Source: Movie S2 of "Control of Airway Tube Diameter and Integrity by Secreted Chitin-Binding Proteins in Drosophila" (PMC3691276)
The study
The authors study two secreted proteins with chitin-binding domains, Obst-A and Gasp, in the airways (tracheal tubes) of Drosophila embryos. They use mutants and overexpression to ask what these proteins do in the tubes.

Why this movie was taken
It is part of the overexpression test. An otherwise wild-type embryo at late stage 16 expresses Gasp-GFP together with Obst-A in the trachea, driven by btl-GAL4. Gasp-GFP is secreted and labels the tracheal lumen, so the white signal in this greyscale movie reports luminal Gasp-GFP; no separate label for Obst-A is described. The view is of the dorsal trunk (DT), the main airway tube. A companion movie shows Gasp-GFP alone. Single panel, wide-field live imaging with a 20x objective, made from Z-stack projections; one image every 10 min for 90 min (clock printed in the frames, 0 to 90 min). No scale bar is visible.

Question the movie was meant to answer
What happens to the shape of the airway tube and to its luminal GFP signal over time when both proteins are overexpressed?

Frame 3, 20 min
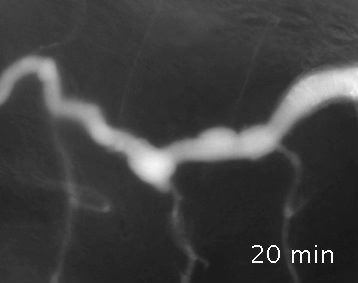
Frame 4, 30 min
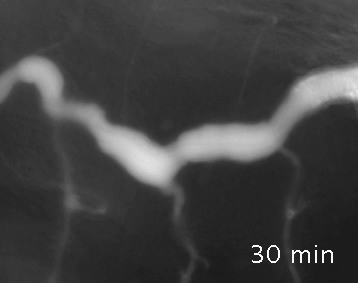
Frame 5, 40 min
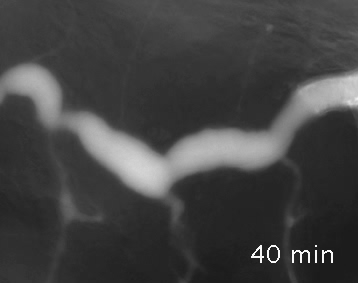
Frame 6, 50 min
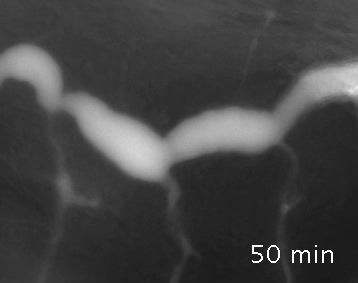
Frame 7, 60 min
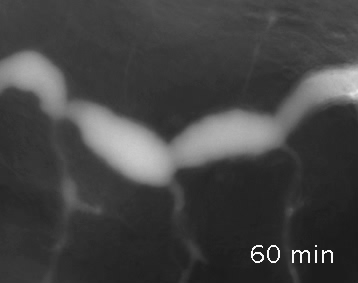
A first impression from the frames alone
The co-overexpressing trunk balloons radially, deflates and then loses its continuous lumen within about 70 min. The frames show uneven calibre at 20 min, wide swellings at 30-60 min, thinner and scalloped segments at 70 min, a partly collapsed trunk at 80 min and a blunt end at 90 min. Junction spacing stays nearly constant until 80 min, so the change is in diameter. In other work the chitin-rich matrix is known to restrain and stabilise tube shape, so more matrix protein might be expected to stiffen the tube. Here the wall behaves as if it were weaker. My inference is that an excess or wrong ratio of Obst-A to Gasp disorganises the matrix or its link to the apical surface. The Gasp-GFP companion embryo stays even, but this is one embryo of each kind.

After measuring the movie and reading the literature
Overloaded fly airway balloons, deflates and loses label
In one fly embryo making extra Obst-A and Gasp, two neighbouring stretches of the main airway swelled to about 1.6 to 2 times their width within an hour, shrank again and lost their luminal label, which the source paper already reports as dilation followed by collapse.

The airway of a fly embryo fills with a chitin-based matrix that is removed before gas enters. The movie asks what happens when tracheal cells make too much of two matrix proteins, Obst-A and Gasp.

What cannot be shown comes first. The movie has no wall label, no chitin label and no bright-field view, so it tests neither the mechanism nor loss of the lumen. At 90 min the left trunk has no label and the rest ends bluntly, but focus or tilt has also changed. Collapse, clearance, defocus and a break all remain possible in that frame. The second connective shifts 8-13 px to the right while the third hardly moves, which hints at retraction but does not prove it.

The ballooning and deflation are real in this embryo. Two of two named segments widen from 23-25 px at 10 min to 40-45 px at 60 min and return to 22-26 px at 80 min (a check agrees). Swelling starts as a local node at 10 min and bulges at 20 min. The right-hand trunk of the same embryo stays at 30-33 px. In the single Gasp-only companion, three of three segments widen evenly by 7-26% and none deflates.

I withdraw a stronger claim. Label concentration seemed to halve during swelling, but it fell to 0.59 in the non-dilating trunk too, so most of the fall is general fading or imaging. What survives is that from 60 to 80 min GFP and cross-section fall together in both segments while the right trunk holds its signal. That fits contents leaving with volume, in one embryo.

The first reader proposes a disorganised, weaker matrix. The authors say much the same about collapse; for dilation they favour a matrix that pushes the tube open. The movie cannot separate pushing from yielding.

The finding is fully reported in the source: local dilations in 58% of co-expressing embryos, partial clearance and collapse, citing this movie. Figure 7c appears to be this embryo, and Figure 7d gives penetrance for 16, 12 and 38 embryos, with about 54% plotted. So dilation does not rest on one embryo, although nearly half of the co-expressing embryos did not dilate. Collapse is not counted in the paper, and no Obst-A-alone data are plotted in Figure 7, though the Discussion says neither protein alone gave a notable increase.

Related dilation or collapse is known from other matrix disturbances. The result is ordinary for this paper and scores low.

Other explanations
1. Matrix as an expanding mould (the authors' view of dilation), against a weakened wall (first reader). The movie cannot tell pushing from yielding; about 45% each for the dilation step.
2. Normal expansion and clearance exaggerated: all 3 companion segments widen, but evenly and without deflation. About 10%.
3. GFP clearance or defocus, not loss of the tube, at 90 min: focus or tilt changed and the left side is blurred. About 45% for that frame. Deflation at 70-80 min is better supported, because blur would widen a profile, not narrow it.
4. Physical break with recoil: the second connective shifts 8-13 px right while the third shifts 1 px; posture or tilt could do this. About 20% for the 80-90 min step.
5. Mounting or light damage, or body movement: one embryo, one field jump; cannot be excluded here. The scored series makes it unlikely for dilation (about 10%), less so for the collapse (about 20%).

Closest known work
Nearest: PMC3691276 (opened, the source): same movie, same dilation and collapse, nearly the same explanation. What is left as new is only description: the time course, the beaded onset, and label falling with volume during deflation.
PMC10597583 (opened, passages): tracheal chitinase 2 expression gives excessive dilation through reduced luminal chitin; wurst;pio mutants show dilatations, collapsed lumen and gas-filling failure. Same kind of phenotype, different genes; the images described are stainings and bright field.
PMC10564452 (opened, passages): kkv, knk or gasp mutants described as showing irregular shape and diametric expansion; ellipsoid dilations with activated DAAM. Different cause.
PMC7414880 (opened, passages): disturbed taenidial folds linked to tube collapse; different gene.
PMC6176944 (opened, passages): rebuff loss lowers luminal ObstA and lengthens tubes.
PMC6333334 (opened, passages): apnoia larval inflation defect; not the same.

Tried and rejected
Two-fold dilution of luminal GFP by swelling (my first draft): withdrawn. The index falls to 0.38 in A and 0.51 in B by 60 min, but also to 0.59 in the non-dilating right trunk. Relative to that trunk the fall is only 0.64 and 0.86, and the companion dips to 0.72-0.75 in 2 of 3 segments. Gamma checks did not address this.
My first-draft statement that the right trunk keeps its signal: true only for 60-90 min.
Uniform bleaching or rescaling as the whole cause of late loss: rejected, since the right trunk holds at 60-90 min.
Repeated frames: none.
A fixed-axis companion profile drifted off the tube; redone with tracking. The half-maximum area in the right-trunk box suggested narrowing (32.7 to 26 from 10 to 60 min), but tracked width is steady at 30-32.
First registration attempt failed, redone.
Literature searches for a separate report of Obst-A plus Gasp overexpression found only the source.

